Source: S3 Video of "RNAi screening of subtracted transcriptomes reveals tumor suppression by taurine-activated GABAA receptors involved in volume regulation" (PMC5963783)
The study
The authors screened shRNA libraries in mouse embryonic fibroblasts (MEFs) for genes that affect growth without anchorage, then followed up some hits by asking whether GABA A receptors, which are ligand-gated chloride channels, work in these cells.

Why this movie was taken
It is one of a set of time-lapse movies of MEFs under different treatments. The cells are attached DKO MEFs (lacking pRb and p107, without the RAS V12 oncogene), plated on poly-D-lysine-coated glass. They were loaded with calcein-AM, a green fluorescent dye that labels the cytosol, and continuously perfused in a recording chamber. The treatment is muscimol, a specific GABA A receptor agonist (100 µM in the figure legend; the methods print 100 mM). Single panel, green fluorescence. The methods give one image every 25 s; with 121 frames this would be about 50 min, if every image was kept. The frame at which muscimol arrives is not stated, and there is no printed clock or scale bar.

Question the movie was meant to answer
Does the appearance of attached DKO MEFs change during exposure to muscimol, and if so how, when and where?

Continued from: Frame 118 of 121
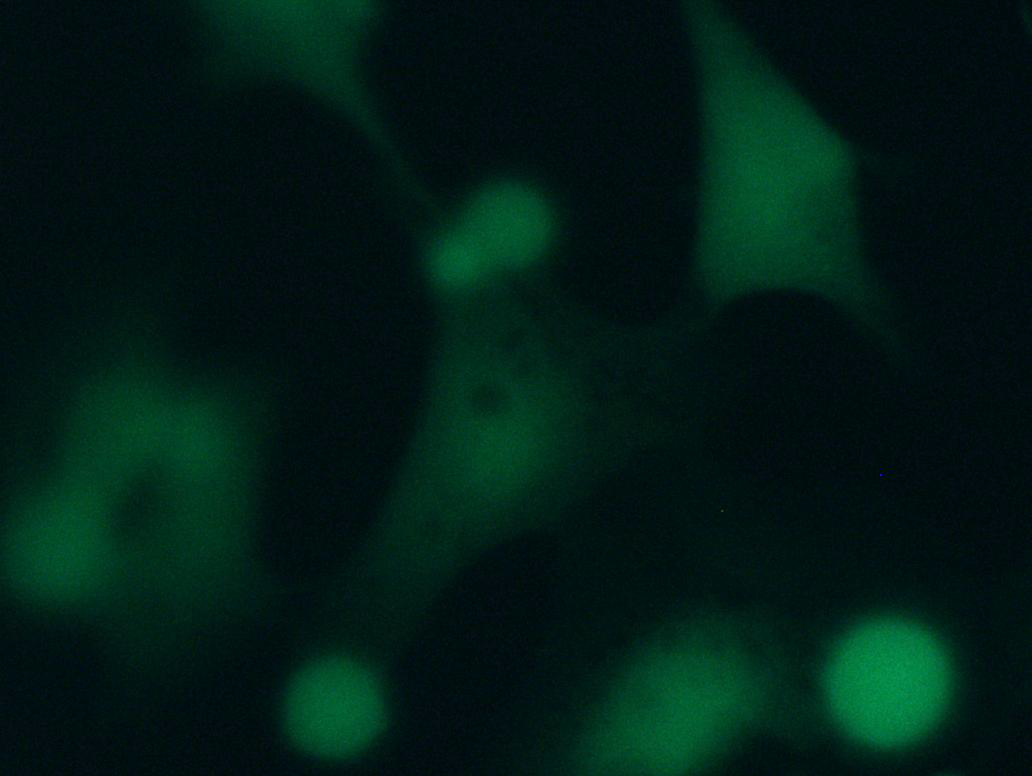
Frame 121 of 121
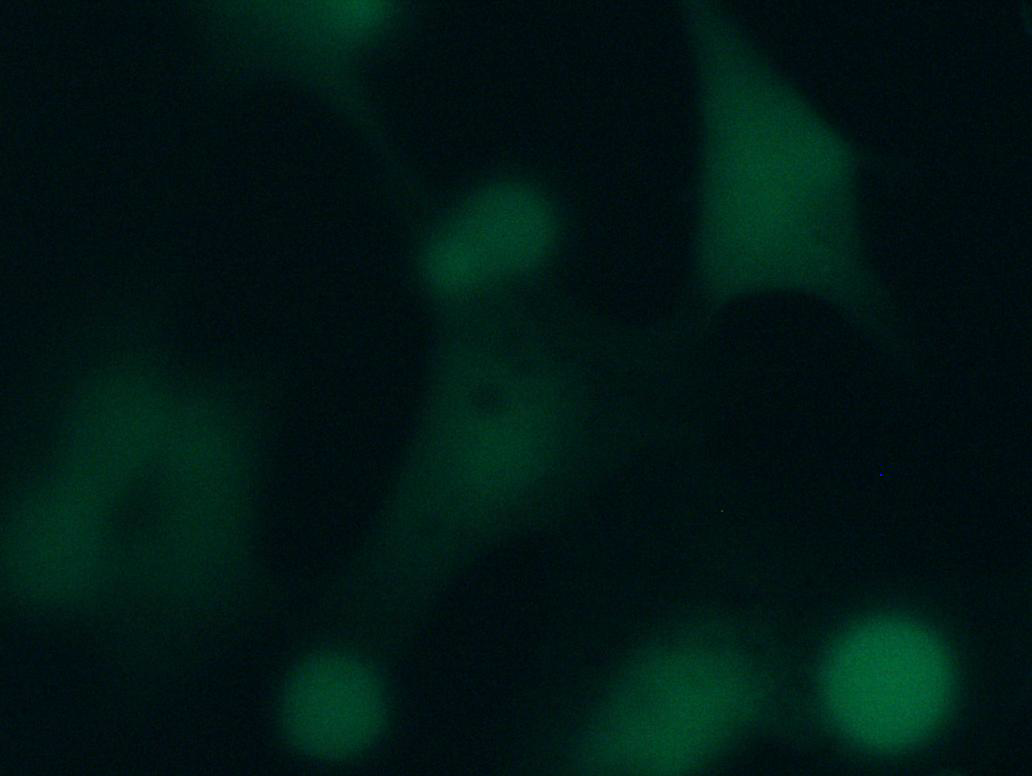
The fibroblasts lose calcein signal quickly over these last 75 s (if no images were dropped), while their established blebs barely widen. The lower cell's large bleb loses about a third of its signal at almost constant size, so dilution cannot explain much of it. Much of the loss falls in the first step, when cells dim by roughly 16-30% and the left pair blurs, and dimming then continues at about 7-12% per interval. Skipped images, extra exposure or a focus jump may explain that first step. The continuing loss still far exceeds the slow fading of the quiet period and reaches the bleb-free upper-right cell, so dye leakage through failing membranes is plausible. No large bleb collapses.

The upper cell's right side shows a bright, blurred bulge at the field edge from that same first step, and holds it against the general dimming, so it is probably a late bleb. The central cell's two lobes lose their waist mainly through blur, so fusion remains unproven, and its large compartment fades without visible swelling.

Overall, these cells hold their form for nearly 40 minutes, then bleb in several places within minutes. A delayed muscimol response fits. In companion movies of similar length, attached cells given taurine, another agonist, also bleb late, but those given taurine with a receptor blocker do not. That makes light damage alone less likely, though muscimol's arrival time and a vehicle control are still missing.

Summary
These fibroblasts stay flat by balancing actin tension against adhesion, and their intact membranes retain calcein. Assuming one image every 25 s, they keep their outlines, contacts and dye-excluding compartments for about 38 min (frames 1 to about 92). Apparent gains and losses of compartments track focus, and the central cell's small compartments and the upper-right cell's main puncta stay almost immobile. Calcein dims slowly, by about 0.1-0.2% per interval, with a few field-wide steps of 2-4% at refocusing. Those steps suggest extra exposure or skipped time, so the clock is approximate.

The lower cell then puts out two spheres almost together at about 38 min, one from its thin lamella and one beside its centre. Another appears at the central cell's lower tip by 42 min (frame 102), and more sites bleb in the central cell and left pair by 44-45 min (frames 106-110). Sustained inflow of cytosol, probably with extra water, inflates the main blebs through weakly supported membrane. Two small blebs fail: one on the central cell's upper arm fades within a minute or so, and the one beside the lower cell's centre drains or shrinks away by frame 116. The largest slow from about 47 min and barely widen by 49-50 min. Meanwhile calcein falls ever faster in every cell, including the upper-right one, which never visibly blebs. Leakage, bleaching and defocus may all contribute.

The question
Yes, their appearance changes, but the movie answers the question only partly. It clearly shows when and where: no convincing change until about 38 min, then large, persistent blebs on the lower cell, the central cell's tip and upper lamella, and the left pair, with a probable late bleb on the upper cell. Frames 1, 33 and 70 show the steady state; frames 93-121 show blebbing and calcein loss. Most cells keep spread outlines beneath the blebs.

Cause is not shown by this movie alone. Companion movies help: attached cells under hypo-osmotic shock or taurine form similar spheres and then lose dye. Cells given taurine with gabazine or L655703 do not bleb over a similar number of images, and lose dye only slowly. This supports swelling driven by chloride and water entry through GABA A receptors, and makes light damage alone less likely. It is not proof: those blocker controls used taurine, light doses are not stated, muscimol's arrival time is unknown, and no vehicle or antagonist control for muscimol is shown.

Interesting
1. The upper-right cell stays bleb-free while its neighbours bleb, yet it loses dye on the same schedule. It may have fewer receptors, a different chloride gradient or a stronger cortex. The difference is clear in this field, but it is only one cell; its cause is a guess. Chloride imaging or patch clamp, then receptor staining of the same cells, with gabazine and equal-light vehicle controls, would test this.

2. Large blebs inflate for minutes without retraction, then slow, and the biggest gains volume faster than dye. Contractile blebs elsewhere expand for 10-30 s and retract over 1-2 min (PMC4632591), whereas strongly hypotonic hamster cells form large, almost spherical blebs and leak calcein (PMC7750460). This suggests lasting cortex detachment and osmotic inflow, with leakage as tension rises. I am confident of the growth pattern, less so of the mechanism. Labelled actin and ezrin, osmotic shifts and propidium iodide could separate cortical failure, swelling and membrane injury.

3. The central cell's large perinuclear compartment survives throughout without swelling, even during blebbing. It may be a lipid droplet or a vacuole isolated from the water flux. Its persistence is fairly certain, its identity unknown. Neutral-lipid dye, LAMP1 labelling and confocal stacks would identify it and measure its volume.

